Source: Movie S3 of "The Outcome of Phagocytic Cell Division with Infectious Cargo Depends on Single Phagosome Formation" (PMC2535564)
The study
The authools let mouse macrophage-like J774.16 cells take up Cryptococcus yeasts or inert polystyrene beads, film them for about 24 h, and ask how the ingested particles are shared out when a host cell divides and what becomes of the daughter cells.

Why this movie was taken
It is one of the recordings used to follow host cells carrying yeasts through division and afterwards. The matching figure gives the yeast as C. neoformans strain H99; by the methods, H99 was opsonised with 20% guinea pig serum and the host cells were activated with LPS and interferon gamma. Greyscale live imaging on an inverted microscope, with no fluorescent marker described. Single small cropped field; one image every 4 min, 34 frames, with a printed clock running from 0 to 132 min. Imaging began about 1 h after phagocytosis was started. The matching figure was taken at 20x; no scale bar is seen in the first and last frames.

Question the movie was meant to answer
How do a yeast-carrying host cell and any daughter cells behave over time, and where do the yeasts end up?

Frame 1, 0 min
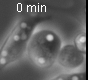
Macrophages engulf complement-coated yeasts through their complement receptors and enclose each one, or several together, in a membrane-bound phagosome. In most microbes' case, fusion with lysosomes then acidifies and digests the cargo, but work elsewhere shows that *C. neoformans*, shielded by its polysaccharide capsule, tolerates this compartment, can bud inside it and can sometimes be expelled without killing the host. J774 cells are a proliferating line, so a host may also enter mitosis with its cargo aboard. It would then round up, segregate its chromosomes and cleave, and each phagosome would go to whichever daughter inherits the cytoplasm around it. The experiment asks how that sharing happens and whether the daughters stay apart.

About an hour after phagocytosis began, the central macrophage is large and rounded and appears to hold two refractile yeasts near opposite ends, apparently in separate phagosomes. Its rounding would suit a cell in or approaching mitosis, but loosely attached macrophages are also round, and without a DNA marker no chromosome plate can be identified with confidence. A smaller round cell with no obvious yeast abuts it, so the two could be recent sisters or simply neighbours. The elongated macrophage on the other side is spread on the substrate and is associated with several yeasts.

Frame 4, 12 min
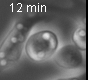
The central macrophage is drawing itself into a tighter sphere, and both yeasts are carried along inside it. Its outline shortens mainly along its long axis, most markedly in the last 4 min, going from oval to nearly circular with a sharper rim. The brighter periphery suggests a taller, more curved cell, though a focus shift could add to it.

This strengthens the case for mitotic rounding. In other animal cells, entry into mitosis loosens substrate adhesions while cortical actomyosin tension and internal pressure round the cell. Simple detachment or contraction would look similar, and the darker centre cannot be identified as chromosomes without a DNA marker.

The yeasts stay near opposite sides but move closer together as the cell shortens, so their phagosomes are probably carried passively with the cytoplasm. No furrow has formed and neither yeast has left. The smaller neighbour keeps changing shape beside it, so it is still motile.

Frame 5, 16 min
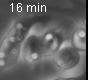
The central macrophage now appears to be dividing, with one yeast in each half. In under 4 min its near-circular outline has become two lobes, with indentations on opposite sides between them. This favours mitotic rounding over simple detachment as the explanation for the earlier shape change, although chromosome separation cannot be seen.

In animal cells generally, the anaphase spindle activates RhoA at the equator, and an actomyosin ring then pulls the membrane inward. That would suit this speed. The lobes still touch and no clear gap or bridge is resolved, so cleavage may be incomplete. A contractile shape change remains a less likely alternative.

The yeasts have moved about a fifth farther apart, and the line joining them has swung by roughly 20° as each slides sideways with its own lobe. That turn is what passive carriage by the two bodies of cytoplasm would give. Because the yeasts already lay on opposite sides of the rounded cell, the furrow's orientation probably sorted them, without any need for active transport of the phagosomes. One such split cannot distinguish chance from a regulated sharing mechanism.

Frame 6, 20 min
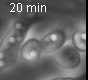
The central macrophage has nearly finished cleaving, and each daughter now holds one yeast. The shallow two-lobed shape of 4 min ago has become two bodies with their own curved rims, meeting at a narrow contact. A passing contraction is now a much weaker explanation than cytokinesis, although the chromosomes still cannot be seen.

One daughter is a compact oval, while its sister tapers toward the contact, probably because the constricting ring has drawn its cortex in there. A midbody bridge could lie at this junction but is not resolved. In other mammalian cells, abscission often follows furrowing by an hour or more, so the sisters may still share cytoplasm.

The yeasts are only about a tenth farther apart, consistent with passive carriage in separating cytoplasm. Each is wide relative to its host, so a narrow bridge would probably block its phagosome from crossing. That would fix the one-to-one sharing unless the daughters rejoin or a yeast is expelled.

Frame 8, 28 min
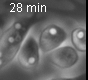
The two daughters are leaving their rounded mitotic state and starting to respread, each still carrying its one yeast. The sister that tapered toward the contact first filled out into an oval, so its taper was transient, as expected if the furrow had drawn it in. In the last 4 min, both cells changed shape: one became a pointed teardrop alongside the elongated macrophage, the other broader and angular. Their darker interiors suggest flattening.

In other animal cells, falling Cdk1 activity at mitotic exit lets integrin adhesions rebuild and Rac-driven actin push out the edge, which would suit this timing. The sisters still lie almost against each other, so an unresolved midbody bridge remains possible.

The yeasts are now over a third farther apart, toward opposite outer margins. The cells' centres separate less, so the phagosomes have probably also shifted within their hosts, by cytoplasmic flow or microtubule motors. Neither yeast has been expelled or exchanged, and the one-to-one split holds.

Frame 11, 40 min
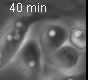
The daughters are continuing to respread, each with its yeast aboard, now more slowly than during cleavage. Both have lost the sharp, curved rims of rounded cells and have dark central bodies surrounded by paler, thin margins. The rounded yeast-bearing neighbour keeps its crisp rim, so defocus alone is unlikely to explain this. The teardrop daughter's body shifts a little away from its sister, while the other daughter's pale sheet now reaches toward the cells beside it. Branched actin, driven by Rac and Arp2/3, probably pushes out these sheets while new integrin adhesions hold them down, as in other spreading macrophages.

The yeasts are only a few percent farther apart, so their earlier separation has nearly stopped. Each phagosome now probably just follows its host's changing shape. The sisters still lie side by side with no fusion visible, though a hidden bridge remains possible. Neither yeast has visibly budded or left its host, which is unsurprising over 12 min.

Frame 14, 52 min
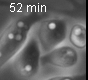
The daughters have moved from spreading to shifting their bodies away from each other, taking one yeast each. The yeasts are about a third farther apart, nearly all of it since 44 min. The broader daughter's thick body moves away while its tapered rear stays near its sister. The teardrop daughter lengthens the opposite way, and its yeast stays in the far end. Each phagosome therefore seems to travel with its cell body.

This looks like early migration: actin probably advances each outer margin while myosin pulls the body forward, though a lingering midbody bridge could also hold the rear.

The small yeast-free neighbour has extended a tapered process to the daughters' junction. The dark link seen there at 48 min could be that process or the sister's tail, so it is not evidence of refusion, and a pale border again separates the daughters at 52 min. A faint body, distinct from 44 min, sits almost against the teardrop daughter's yeast. It is too small and dim to call a bud.

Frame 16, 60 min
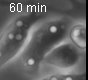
The two daughters appear to be rejoining into one cell, bringing both yeasts back into a shared body. At 56 min their cytoplasm already looks continuous on the side next to the elongated macrophage, with a cleft left only toward the small yeast-free neighbour. By 60 min that cleft has closed, leaving one long body with no visible boundary between the sisters. The pale border with the small neighbour largely persists, so blur alone is unlikely to explain the loss.

The yeasts remain near opposite ends but are now about a fifth closer, probably because each phagosome moves with its surrounding cytoplasm. The earlier shift apart was therefore not the start of lasting separation.

If a midbody bridge had persisted, it could have widened as the furrow regressed; alternatively, separated membranes may have fused after contact. Tight overlap could also hide a boundary. Mixing of contents or two nuclei in one cell would settle it, but neither is resolved here.

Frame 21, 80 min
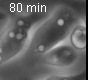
The rejoined daughters are now behaving as one migrating macrophage with both yeasts aboard. No cleft has reopened in 20 min, and a single thick central body lies between the yeasts, which strengthens the case for reunion over two overlapping cells. Two nuclei would confirm it but remain unresolved.

The yeasts end nearly a fifth closer, mostly through a step between 68 and 72 min as the trailing one is drawn inward. After that both move the same way at similar spacing, while the neighbouring macrophage's yeasts barely shift, so field drift cannot explain it. A broad, thin sheet spreads ahead of the leading yeast by 80 min. Actin assembly probably extends this front while myosin contracts the rear, carrying the phagosomes along.

The faint body beside the trailing yeast keeps its place as the yeast travels, so a bud is more plausible than before, but it shows no clear growth and could be a vesicle. That yeast's dimming more likely reflects focus than digestion. The rear border with the small neighbour has become indistinct, which could be simple overlap.

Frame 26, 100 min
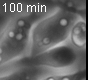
The rejoined macrophage is shortening and broadening instead of continuing to migrate, and it still holds both yeasts. The yeasts first separate slightly, then from 84 to 96 min draw together, ending about a fifth closer than at 80 min. They do so in two steps. Until 92 min the trailing yeast is drawn inward, while the leading one advances until about 88 min. After that the trailing yeast nearly stops and the leading one slips back by roughly two-thirds of its advance. Actomyosin contraction probably drew in the rear first, and the front then lost hold and gave way. Another cell's edge appears at the front as the advance stops, so contact inhibition is possible.

No cleft reopens between the former daughters, which further supports reunion, though two nuclei remain unresolved. The border with the small neighbour becomes traceable farther toward the rear, so its earlier blurring was probably overlap, not another fusion. That neighbour extends a process beneath the retreating rear.

The faint body keeps its spacing from the trailing yeast over this longer journey. An attached bud or shared phagosome is therefore likelier, but growth is not evident.

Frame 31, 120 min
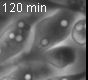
The rejoined macrophage has settled in place, neither migrating on nor splitting again. Its two yeasts hold nearly constant spacing until 112 min, then end about 6% farther apart as the trailing one slips back toward the rear. The leading yeast hardly moves, so a slight relaxation of the rear, with its phagosome following the cytoplasm, is more likely than renewed advance. No cleft appears in the body between the yeasts. About an hour after the apparent reunion, a stable shared cell remains the best reading, although two nuclei are still unresolved.

The small neighbour remodels more. Pale, textured patches come and go in its thick body, clear at 108 and 116 min and weaker between, as they also did at 52, 68 and 84 min. Short-lived ruffles or fluid-filled vesicles on or in its upper side would suit this better than steady thinning. By 120 min a blunt point projects from its far side. Its boundary with the macrophage's rear is again lost where they overlap. A yeast-bearing macrophage also crawls into view nearby.

The faint body keeps its size and spacing beside the trailing yeast. It remains attached or co-enclosed, but 20 min without growth does little to support active budding.

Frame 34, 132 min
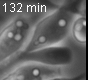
The rejoined macrophage ends the recording still undivided, with both yeasts inside. It is becoming more spindle-shaped as its rear tapers and its front narrows against the cells ahead. The yeasts part very slightly at 124 min and end about 5% closer, with both contributing a little. So small a change shows only that the phagosomes follow the cell's shape, not that contraction has resumed.

The small neighbour has withdrawn its blunt point by 124 min and then become a smooth club with a long tail, as if polarising. By 132 min a continuous pale border separates it from the macrophage almost to the rear tip, further evidence that they only overlapped. Another yeast-bearing macrophage crawls along its other side.

The faint body keeps its size and spacing beside the trailing yeast, so growth by budding remains unsupported.

Here, one-to-one sharing lasted only about 35–40 min before apparent reunion returned both yeasts to one host. Reunion has now held for over an hour, but whether that host is binucleate remains unresolved, and one example cannot show that yeasts caused it.

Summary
Complement-opsonised yeasts, presumably in phagosomes, move with the host's cytoplasm, so division shares them out and any reunion pools them again. The central macrophage, carrying two yeasts on opposite sides, tightened into a sphere by 12 min, furrowed at 16 min and had nearly cleaved by 20 min, leaving one yeast in each daughter. An equatorial actomyosin ring probably drove this, as in other animal cells, and the furrow's orientation probably sorted the yeasts.

From 28 min the daughters respread, and by 52 min they had shifted apart. At 56 min their cytoplasm began to look continuous, and by 60 min no boundary remained. The apparent single macrophage migrated with both yeasts until about 80–88 min, then drew in its rear, slipped back at its front and settled. It was still undivided at 132 min. Actin-driven protrusion and myosin contraction probably powered these shape changes. The small yeast-free neighbour stayed separate, overlapping the macrophage only at times.

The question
The movie answers the question partly. The sequence is well supported: rounding and cleavage at 12–20 min, one yeast in each daughter through 52 min, then apparent reunion at 56–60 min. Both yeasts end in one host, which shows no cleft through 132 min, and neither is visibly expelled or digested. One-to-one sharing therefore lasted only about 40 min. In two companion movies of the same study, other sister cells touched for hours yet kept a visible boundary, so contact alone need not hide the border between sisters.

Without nuclear, membrane or cytoplasmic markers, true reunion cannot be fully separated from tight overlap, nor late fusion from a regressed furrow. One division cannot show whether one-to-one sharing is regulated or random, or whether the yeasts promoted reunion.

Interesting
1. The daughters showed a pale border at 52 min and lost it by 60 min. They may have fused after separating, or a hidden bridge may have widened. In HeLa cells the bridge membrane is cut on average about 3 h after furrowing (PMC10908825), so a bridge could well have survived the 40 min here. I am fairly confident of reunion but not of its route. Membrane and nuclear labels, with photoactivated GFP in one daughter before reunion, would test whether cytoplasm was already shared. Uninfected and bead-carrying controls would test the yeasts' role.

2. A faint body stays beside the trailing yeast from about 44 min to the end, and perhaps from 16 min, at nearly constant distance and without clear growth. A free yeast with a small bud in a companion movie looks similar. It could be a stalled bud, a vesicle or debris in the same phagosome. Confidence in the association is moderate, but its identity is unknown. Calcofluor white for cell wall and LAMP1 for the phagosome membrane would help.

3. A yeast-bearing neighbour stays round and sharp-rimmed throughout the movie, while the dividing cell respread within minutes of cleaving. It could be weakly attached, dying or delayed in mitosis. Confidence in the persistent rounding is high, but in its cause low. Annexin V, a death dye and phospho-histone H3 would distinguish these.

